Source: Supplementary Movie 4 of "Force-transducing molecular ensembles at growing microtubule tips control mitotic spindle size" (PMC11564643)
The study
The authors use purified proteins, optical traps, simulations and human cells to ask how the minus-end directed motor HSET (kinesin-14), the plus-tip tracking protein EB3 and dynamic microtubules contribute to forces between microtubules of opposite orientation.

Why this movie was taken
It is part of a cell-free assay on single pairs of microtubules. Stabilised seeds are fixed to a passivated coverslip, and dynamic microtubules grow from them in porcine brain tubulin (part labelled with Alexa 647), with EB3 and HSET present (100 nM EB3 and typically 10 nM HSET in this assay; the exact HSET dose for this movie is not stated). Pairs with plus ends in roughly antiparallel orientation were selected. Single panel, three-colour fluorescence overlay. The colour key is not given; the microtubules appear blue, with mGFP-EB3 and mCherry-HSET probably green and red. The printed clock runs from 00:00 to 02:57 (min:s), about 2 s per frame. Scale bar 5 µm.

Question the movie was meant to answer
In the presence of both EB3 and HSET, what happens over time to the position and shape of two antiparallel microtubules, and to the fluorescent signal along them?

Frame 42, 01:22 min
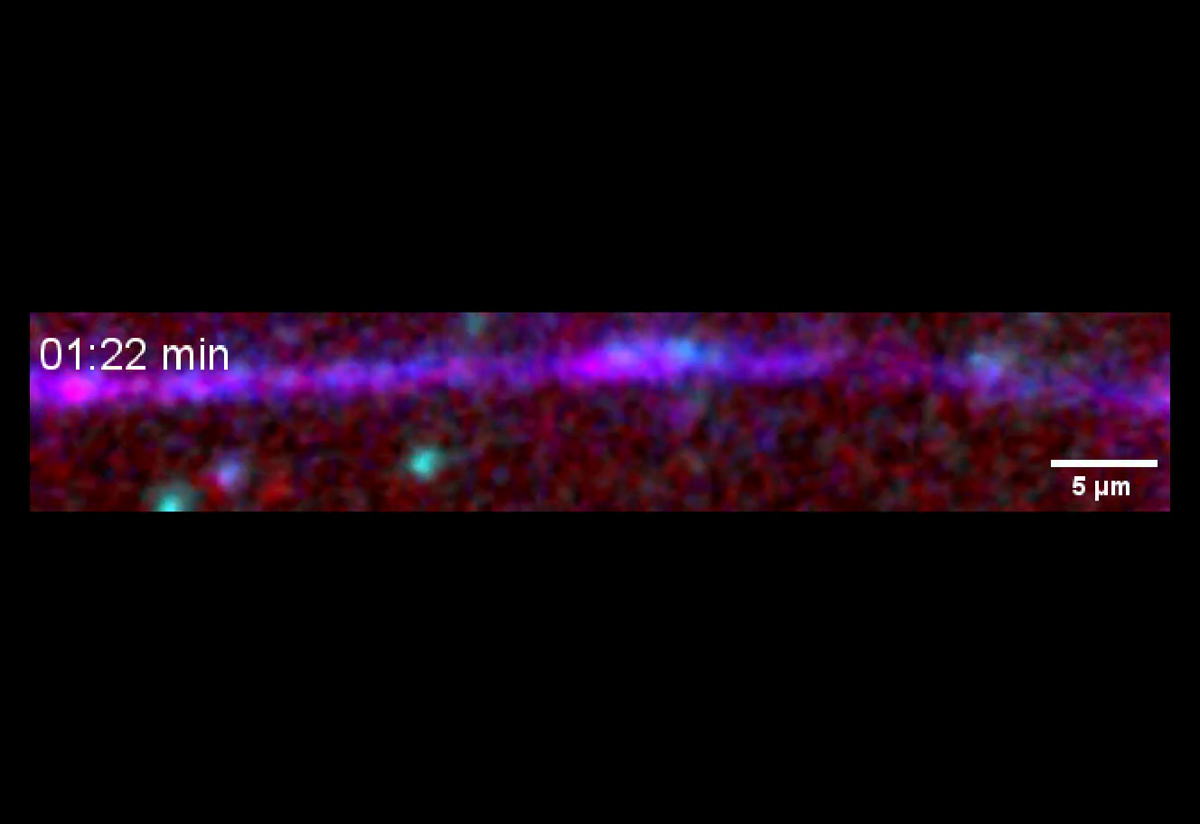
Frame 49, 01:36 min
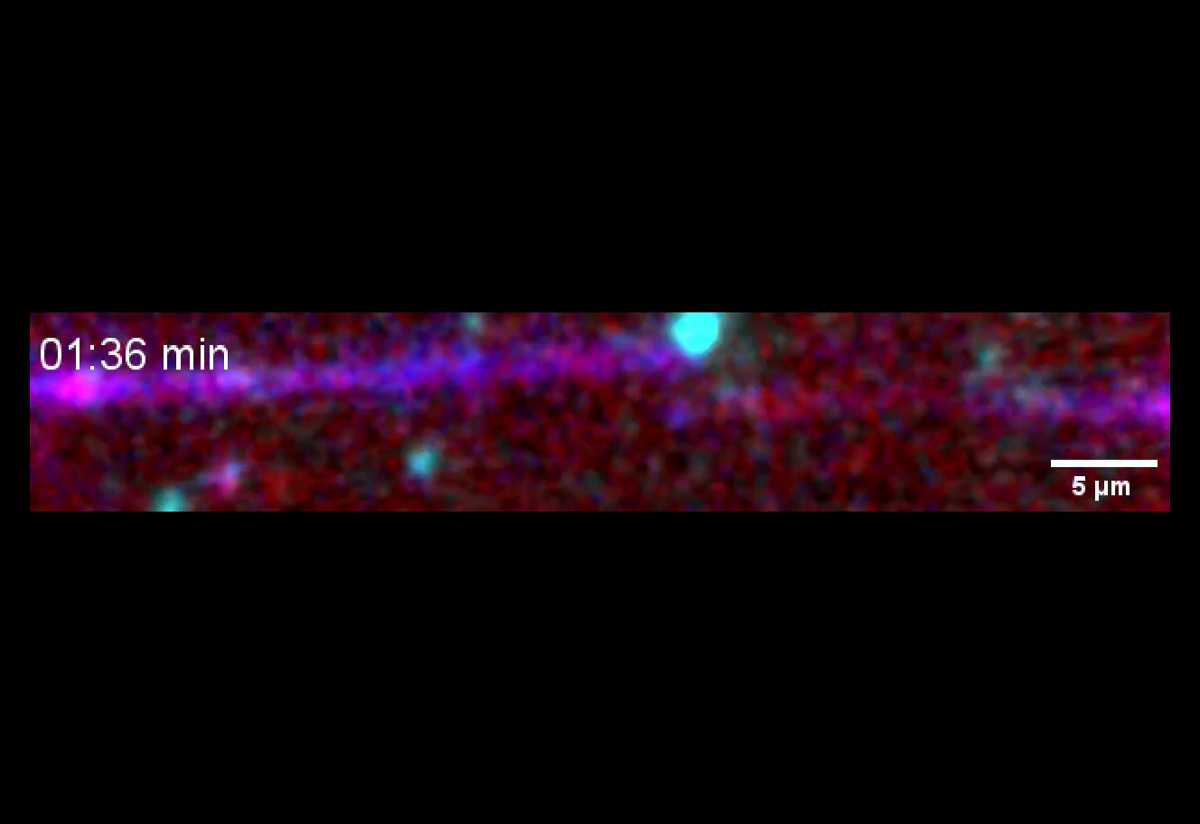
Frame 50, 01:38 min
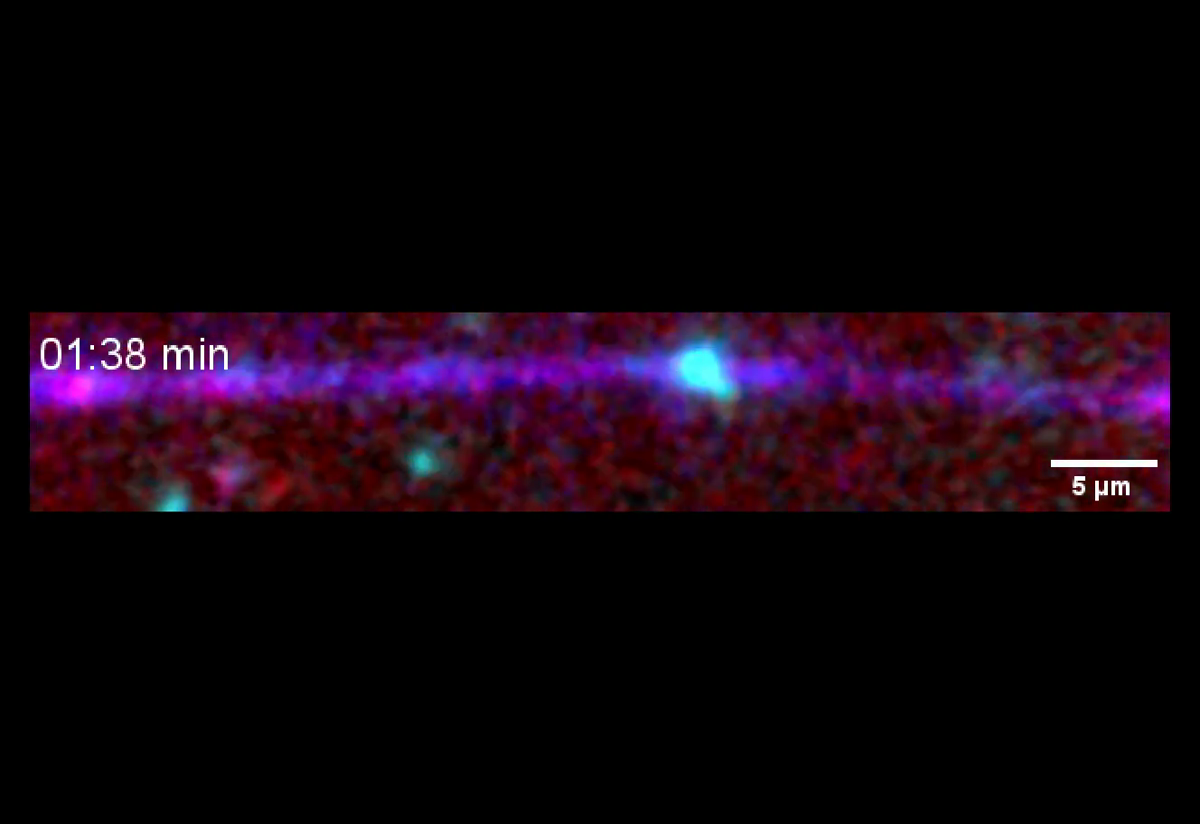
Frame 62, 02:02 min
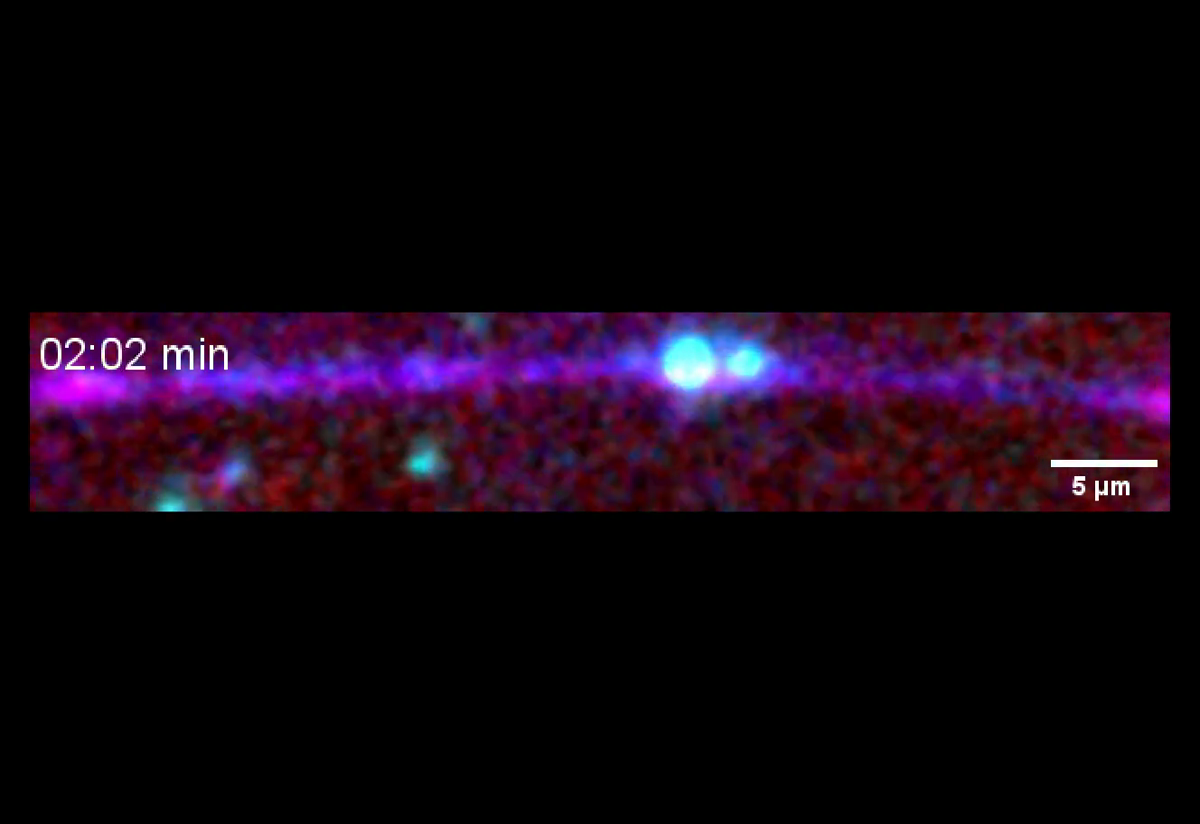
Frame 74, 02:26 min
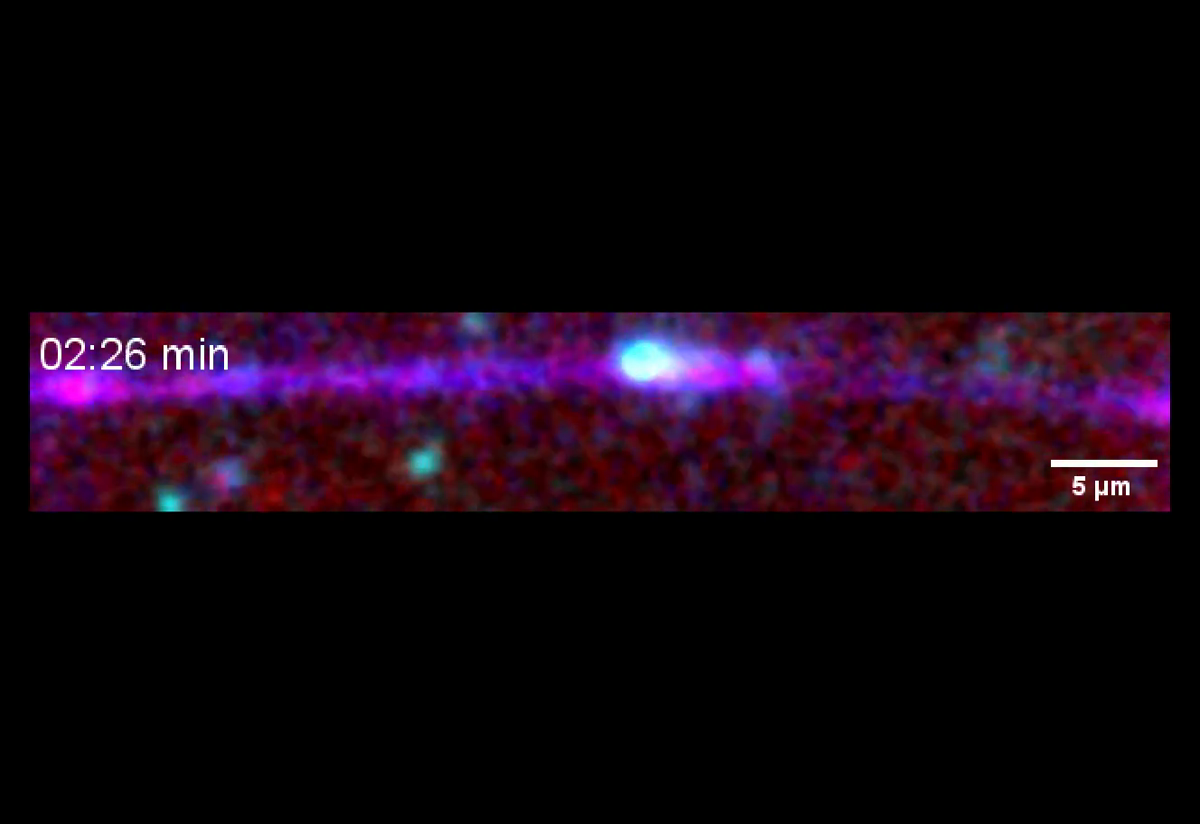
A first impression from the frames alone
EB3 bodies merge, stretch and split, and most of the EB3 appears to change microtubule. Seen: at 01:32-01:36 the saturated round EB3 body rides the left-anchored tip, while the shortened right-anchored tip shows little EB3. At 01:40 each tip has a body. From 01:42 to 01:48 they form one rounded mass, which elongates, becomes a dumbbell by 01:58 and splits by 02:02. The large product then moves with the right-anchored tip, and the left-anchored tip keeps a small, intermittent spot. Inference: superimposed comets passing each other could look like this, but the swap in which tip is large suggests net EB3 transfer. A round, saturated body about 2 µm wide that coalesces and splits is more droplet-like than an exponential comet. Established: EB-family proteins can form condensates in some conditions. A tip-to-tip hand-off through antiparallel contact would be a way for one plus end to supply another with EB3 and bound partners.

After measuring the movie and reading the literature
Two EB3-tipped microtubules pass; hand-off not shown
In one encounter, two bright spots on facing microtubule ends seem to fuse and split, but two blurred, overexposed spots passing each other give the same shapes, and which end is brighter also flips without the ends touching, so a hand-off of EB3 is neither shown nor excluded.

First, what could not be tested: whether EB3 molecules moved between tips needs unclipped data or two-colour EB3, and there is one encounter.

The described sequence is seen. The right-anchored microtubule has shrunk back and carries little EB3 while the left tip is bright. At frame 51 each tip has a body of similar fitted brightness. They then form one rounded mass, elongate and part by frame 62, and the right tip's body is now larger. The first reader suggested droplets that coalesce, split and hand EB3 over.

The shapes do not need droplets. Fitted width is about the same for dim and saturated tips and only slightly above that of static spots. Straight tracks fitted only after separation cross at frame 49.5, and two constant fixed-width spots on those tracks look like one object until frame 59-60, close to the observed 62. Passing is therefore sufficient; it does not exclude contact or exchange.

The swap is real in relative terms and partly counts against me. The left/right ratio falls from 0.99 to 0.46 between frames 51 and 58, then to 0.19 by 65. But the amounts do not balance: by 58 the left has lost 247 and the right gained 74, and by 61 the left is back to 481 while the total has risen. Amplitudes above the display ceiling carry errors of about 40%. The best control is earlier in this movie: with tips over 5 µm apart, the left was brighter in 12 of 19 frames and the right in 7 of 19. A flip in which tip is brighter therefore does not need contact. Movement in the evanescent field is a likely cause, but untested.

The right tip behaves like a comet: EB3 fell before its shrinkage and stayed low during it. Its return at frames 50-51 is probably a rescue, which is inferred; that the neighbouring tip helped is possible.

Other evidence for an interaction remains. The tips separate 0.4-0.5 µm less than predicted at frames 57-60, EB3 turnover is slower in overlaps, and in Movie 2 a compact EB3 body moves off a microtubule crossing, as the paper's HSET transport.

The paper shows what appears to be this pair in Fig. 2a and Supp. Fig. 2a, and its simulation has tip clusters passing. Fusion and transfer of EB-family droplets is known for Mal3/Tea2/Tip1 under crowding. I judge the fusion and splitting an imaging effect over passing tips at about 70%, with limited EB3 sharing still open at about 12%.

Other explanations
1. Some net EB3 exchange between tips while unresolved (about 12%). For: ratio 0.99 to 0.46 over frames 51-58, left 521 to 274, right 524 to 598; slower overlap turnover (tau 16.4 against 5.9 s); lag in separation. Against: left loss (247) far exceeds right gain (74) by 58, left recovers to 481 at 61, sum not conserved; same-size flips without contact. A fused liquid condensate is a narrower form (about 3% of the 12): 100 nM EB3, no crowder listed, though EB3 with HSET was not tested for condensation in any paper I opened.
2. An EB3/HSET cluster leaves the left tip and is carried by HSET along the left microtubule, riding with the right tip (about 8%). For: direction is right (towards the left minus end) and Movie 2 and Supp. Fig. 1d show such transport. Against: two equal bodies already at 51; the large body stays at the left edge of the HSET overlap and moves at 64 nm/s, against about 260 nm/s for the Movie 2 body; but published HSET speeds (Supp. Fig. 3a) overlap 64 nm/s, so speed alone does not exclude it.
3. Contact at frames 49-50 rescues or seeds the right tip (about 8%). For: EB3 returns within about 2 µm of the bright left tip. Against: one event; left amplitude 522, 500, 521 at 49-51, so no visible cost to the left.
4. Whole-field or height brightness change alone: contributes (common rise at 60-61) but cannot give the ratio change unless the tips move separately. About 2% alone.

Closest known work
Nearest opened: PMC9859754 (passages). With 5% PEG-35k, a Mal3/Tea2/Tip1 droplet moves from one microtubule's plus end to another's lattice, travels to its plus end and fuses with the droplet there. Same: EB-family tip body changing microtubule and fusing. Differs: crowder, plus-end motor, fission yeast proteins, transfer seen directly. Left as new if exchange were proven: direct plus end to plus end exchange with EB3 and a minus-end motor, without a listed crowder; not proven here.
PMC12661437 (passages): EB3 condenses with crowder, c_sat 0.8 µM in 8% PEG. Differs: no HSET or antiparallel tips in the passages read.
PMC9859758 (abstract only): Kar9 +TIP body persists on shrinking ends; the right-tip EB3 here did not.
PMC6398475 (abstract only): EBs exchange rapidly at tips.
PMC11564643 (source, opened): same event and EB3 turnover.

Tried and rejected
Conservation of EB3 through 52-57: not usable, fits degenerate (labels swap). My first claim that the left is 'nearly unchanged at the split' used frame 61 only and is withdrawn: at 58-59 the left is 274-333. My first simulation raised the right amplitude from frame 58; repeated with constant amplitudes. My description of the Movie 2 body as a growing tip is withdrawn. Exact rescue frame from the tubulin channel: obscured. Movie 3 as a replicate: tips not resolved.

